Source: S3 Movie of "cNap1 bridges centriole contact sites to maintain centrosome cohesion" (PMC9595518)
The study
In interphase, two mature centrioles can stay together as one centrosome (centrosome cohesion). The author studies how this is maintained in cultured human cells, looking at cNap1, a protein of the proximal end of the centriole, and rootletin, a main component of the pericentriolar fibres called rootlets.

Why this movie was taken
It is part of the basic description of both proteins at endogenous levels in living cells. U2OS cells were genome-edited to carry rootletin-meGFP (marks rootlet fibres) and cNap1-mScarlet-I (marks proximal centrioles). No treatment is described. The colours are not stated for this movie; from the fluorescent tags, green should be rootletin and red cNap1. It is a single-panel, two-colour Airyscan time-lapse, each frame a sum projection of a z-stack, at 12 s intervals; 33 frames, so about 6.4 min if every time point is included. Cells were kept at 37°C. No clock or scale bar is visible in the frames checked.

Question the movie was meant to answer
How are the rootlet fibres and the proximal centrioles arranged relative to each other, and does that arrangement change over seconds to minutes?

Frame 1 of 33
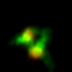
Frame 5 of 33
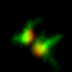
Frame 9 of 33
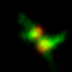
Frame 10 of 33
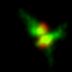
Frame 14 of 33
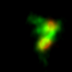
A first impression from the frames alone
The two rootletin caps turn from facing sideways or away to facing each other. Frames: in frames 1-8 the dense rootletin on each cNap1 focus sits on the side or flank away from the partner (outer side for the short-rootlet centriole, the opposite flank for its partner). By frames 17-22 both caps mostly face the gap, and cNap1 alone is exposed on the far sides. By eye, both exposed cNap1 sides turn in one rotational sense while the axis between the foci turns the other way, so this is not rigid rotation of the pair. The two offsets point in different directions within a frame, so a uniform channel shift cannot explain them. Inference: the proximal ends may be pulled into a face-to-face arrangement as their fibres engage, or rootletin may slide around fixed ends. Earlier notes report single turns but not this net alignment.

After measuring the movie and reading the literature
Paired centrioles' fibre roots come to face inward
In 1 of 1 cells where the change could be seen, the dense fibre material on two paired centrioles went from lying sideways or outward to facing the gap between them over about two minutes, as fibre filled that gap. Flat images of one cell, with a second cell that does not show this facing, cannot set it apart from ordinary fibre pivoting and random wandering.

What cannot be shown comes first. This is one transition in one cell. A random walk built from the movie's own steps gives as large a shift 7-17% of the time, or 16-37% when any pair of time windows is allowed. The only other movie with both endogenous tags is already bridged, yet both caps face inward in 1 of 19 frames, though its foci are poorly resolved. There is no distal marker and no z information, so whether centrioles or only fibres turned is untested.

Seen: paired centrioles each carry a dense rootletin patch off-centre on the cNap1 focus. Both caps lie within 45° of the partner direction in 0 of 8 frames early (1-8) and 8 of 9 frames later (14-22), then 5 of 11. The offset toward the partner rises from -0.50 to 1.31 px (upper) and 0.21 to 1.42 px (lower), against jitter of about 0.25 px. It survives in small cores and on the outer edges. The axis turns 40° clockwise, both caps about 55° counter-clockwise. The first reader's wording needs correction: the lower cap was sideways or partly inward from the start, and the upper drifts partly back.

Explanation: caps held fixed in the lab while the axis swings would give about 65% of the upper and 40% of the lower change; rigid rotation would give none. The upper rootlet swings counter-clockwise, as the author's Fig 1D cartoon shows, and the lower short fibre folds into the gap with its cap. Meanwhile the lower long tail turns about 100° the other way, which argues against a rigid in-plane turn of that centriole, but not a tumble out of the plane. Cap alignment and gap rootletin correlate (r 0.7-0.8) only through one shared step: increments give 0.34 and 0.09, frames 14-33 give zero, and the lower cap crosses about four frames after the gap fills.

The source paper prints frames of this event and says rootlets move and make contact or stay independent; I found no measure of facing in its figures or the passages read. Mahen 2018 already reports roots that reorient with centriole movement and pivot about a more stable proximal end in cohered centrosomes. New here is only a 2D facing measurement in one cell.

Verdict: a real projected rearrangement, partly misdescribed, most likely root pivoting plus centrioles swinging round each other. Proximal ends truly turning to face each other stays possible (about 12%). 3D offset vectors in many cells with a distal marker would decide.

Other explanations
1) Centrioles themselves turn or tumble in 3D so that proximal ends face each other (about 20%; could act together with pivoting). For: both caps turn and cNap1 is exposed on the far sides. Against a rigid in-plane turn of the lower centriole: its long tail turns about 100° CLOCKWISE (312° to about 210°) while its cap and short fibre turn about 55° COUNTER-clockwise. An out-of-plane tumble is not excluded: axial FWHM is 913 nm and the movie is a sum projection.

2) Active pulling into a face-to-face arrangement as fibres engage (about 5%): not supported. Random-walk p=0.07-0.17, or 0.16-0.37 with window choice; S2 is bridged with both caps facing in 1 of 19 frames.

3) Rootletin sliding round a fixed centriole (about 3%): untested; the 2018 paper suggests a more stable proximal attachment.

4) Channel shift, rigid pair rotation or focus swap alone (under 3%): shared offset is stable across the transition and the rigid null fails. Green total is within about 3% in all frames, but this may come from per-frame scaling, so it does not itself exclude bleaching; uniform bleaching or scaling would not move a centroid much (inference).

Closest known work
Nearest: PMC5918241 (Mahen 2018; passages opened). Live Airyscan imaging of endogenous rootletin-meGFP with NEDD1-mRuby3: roots have heterogeneous orientations that change with centriole movement, and distal ends pivot about a more stable proximal end, also in cohered centrosomes with roots kept at the centriole interface. Same: live pivoting roots in paired centrioles. Left as new: only the measured 2D offset of rootletin from cNap1 going from not facing to facing, in one cell.

PMC9595518 (source; opened): same cell, facing not measured.

PMC8435291 (passages opened): review; dynamic cohesion and diverse rootlet orientations; no facing transition in the passages read.

PMC9597181 (passages opened): review; C-Nap1 ring anchors rootletin at proximal ends.

PMC4441491 (passages opened): linker loss and centrosome distance.

PMC10901237, PMC7044459: titles/abstracts only.

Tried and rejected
Channel shift, rigid rotation of the pair, green spilling from the bridge alone, focus swap: none explains the whole change. cNap1 focus shape as a readout of centriole turning: upper ellipse angle drifts without clear net change and the lower is near-round early, so uninformative. Gap rootletin as driver: the correlation is one shared step, absent in f14-33. Automatic upper-rootlet tracker locked onto the partner, replaced by an angular profile. S7 and S8 (overexpression) not opened; their fibres are not comparable.

